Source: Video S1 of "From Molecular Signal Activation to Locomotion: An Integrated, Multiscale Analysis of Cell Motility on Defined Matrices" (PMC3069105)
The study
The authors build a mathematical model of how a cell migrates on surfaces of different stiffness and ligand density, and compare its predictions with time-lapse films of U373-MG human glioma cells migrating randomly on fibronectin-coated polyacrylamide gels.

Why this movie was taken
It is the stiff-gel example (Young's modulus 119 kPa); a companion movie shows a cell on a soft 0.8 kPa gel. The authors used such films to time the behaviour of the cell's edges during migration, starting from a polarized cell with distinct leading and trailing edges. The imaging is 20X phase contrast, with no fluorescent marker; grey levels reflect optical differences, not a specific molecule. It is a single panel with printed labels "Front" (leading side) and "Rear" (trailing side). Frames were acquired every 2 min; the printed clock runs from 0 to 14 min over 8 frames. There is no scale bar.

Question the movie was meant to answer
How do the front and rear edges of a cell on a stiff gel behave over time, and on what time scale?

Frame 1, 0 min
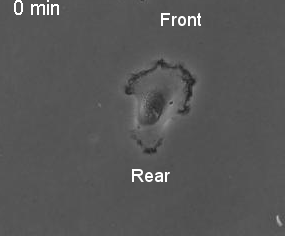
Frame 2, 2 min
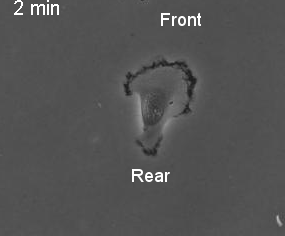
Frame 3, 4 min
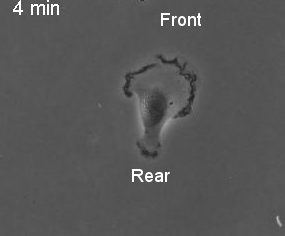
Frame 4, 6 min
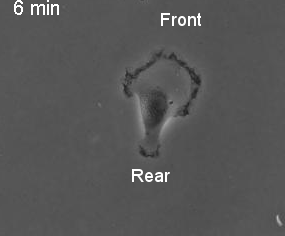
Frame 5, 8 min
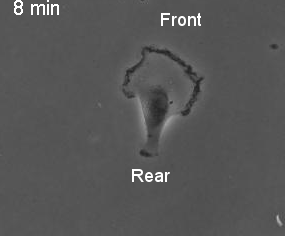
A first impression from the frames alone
The rear behaves like a failing second front: its ruffled rim shrinks before release, while the front takes its largest step. Seen: at 0 min the rear is a small fan with a dark rim, and its tip creeps slightly outward up to 4 min. The rim then contracts to a cup and, by 8 min, to one patch. The 6 to 8 min interval that removes the cup's sides also contains the largest local front step, before the tail lets go. Inference: two protrusive zones may compete for actin, Rac activity or membrane, so loss of rear protrusion could precede and permit detachment. Alternative: side adhesions peel under tension and the rim shrinks passively with the fan; the coincidence is a single event.

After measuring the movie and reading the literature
Ruffled tail narrows before a cell lets go
In two of two filmed glioma cells, the trailing end carries its own small ruffled rim that shrinks in the last six minutes or so before the tail snaps free, but no link to growth at the cell's front was found.

A crawling cell is usually drawn with a protruding front and a passive tail. The reader saw a tail with its own ruffled rim, saw it shrink before release, and wondered whether the front was winning a contest for shared resources. The tests that could show such a contest need reporters at both ends and many releases; these movies offer two releases in phase contrast. The cause is therefore untested.

The rear half of the observation is real. In the stiff-gel cell the rim grows from 0 to 2 min, then its area falls from 113 to 90, 78 and 51 pixels by 8 min, and the tail is gone at 10 min. The sides go first, leaving one patch, and the waist narrows. The tip meanwhile creeps outward by about 4 pixels up to 6 min. The loosest threshold hides the last drop by including the shaft.

The soft-gel cell does the same. Its tail ruffles for about 18 minutes with modest ups and downs, then falls to 156, 136 and 88 pixels, and release follows by 26 min. That final six-minute loss is the largest of ten windows at every one of twelve settings. So 2 of 2 cells show it: a pattern, not a rule.

The front half is weaker. The largest local front step, 15 pixels against 5-6 earlier, does fall at 6-8 min, and net front gain is then the largest before release. But more area is gained in the two intervals spanning and following release, 523 and 537 square pixels against 402, and that surge is absent in the soft cell. Rear shrinkage begins when front gain is lowest. The correlation is negligible in the stiff cell and weakly positive in the soft one. One coincidence among four intervals is expected by chance a quarter of the time.

The best account is that a tail still protruding is drawn in from its sides under tension until one patch holds, then fails. Local signalling could equally stop the ruffling.

The source paper's stills show the narrowing but use it only to time retraction. Its main model gives the rear almost no protrusion, which neither film quite matches. In its weakly polarized variant, rear adhesion sags before rupture with rear Rac nearly flat, so a Rac shutdown is not needed in principle. The nearest paper opened, a review of migration on lanes, already describes back protrusions and protrusion competition, and says rearward protrusions barely affect front motion. What remains new is a modest time course in two cells.

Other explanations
1. Competition (the reader's inference): shared actin, Rac or membrane, with loss of rear protrusion permitting detachment. About 8%. FOR: rear loss and the large local front step share 6-8 min. AGAINST: one pairing among four pre-release intervals (chance 1 in 4); rear shrinkage starts when front gain is lowest; in the soft cell the biggest front gain (+93 px2, 14-16 min) coincides with rising rear darkness (4555 to 5157), though its 22-24 min interval (+50 px2 while the rear falls most) goes the other way.
2. Local signalling (Rac off, Rho on at the tail), independent of the front, stops ruffling and contracts the tail. About 22%. FOR: PMC7380942 links RhoA bursts to tail retraction. AGAINST: untested here; not exclusive with the preferred reading.
3. Optical or threshold artefact. About 5%. FOR: the loosest threshold in the stiff cell hides the 8 min decline. AGAINST: visible by eye and present at all 12 settings in the soft cell.

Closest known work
Nearest opened: PMC11062138 (passages), a review of 1D mesenchymal migration. Same: protrusions at both ends, a moving state with oscillating back protrusion, competition through membrane tension and clutch; it also says rearward protrusions affect front motion "only very little". Differs: lanes, mostly MDA-MB-231, no rim size before release in the passages read.
PMC7380942 (opened, passages): front-to-rear GTPase waves and RhoA bursts at tail retraction. Differs: no rear-rim morphology in the passages read.
PMC9395190 (opened, passages): seemingly competing protrusion-retraction at both ends. Differs: 3D.
PMC10881163 (opened, passages): abrupt narrow-tail retraction in fibroblasts versus keratinocytes. Differs: no tail-rim timing.
PMC6941913 (not available): known only by citation in the review.
Retraction-induced spreading in fibroblasts: recalled, not retrieved; a lead only.
Left as new: the measured time course of rear-rim loss in two U373 cells, nothing mechanistic.

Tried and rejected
Loose rear threshold (10) in the stiff cell merges shaft pixels at 8 min. First radial front trace had dropouts. The first frame-6 correction left a spike; clipping it changes 601/459 to 523/537 px2. First soft-movie script failed on image format. Soft-movie drift estimates are contaminated by moving objects and were not applied. Front-rear correlation, including lags of -2 to +2 frames in the soft cell, found no significant link. A general claim that the front surges after release was dropped: 1 of 2 cells.

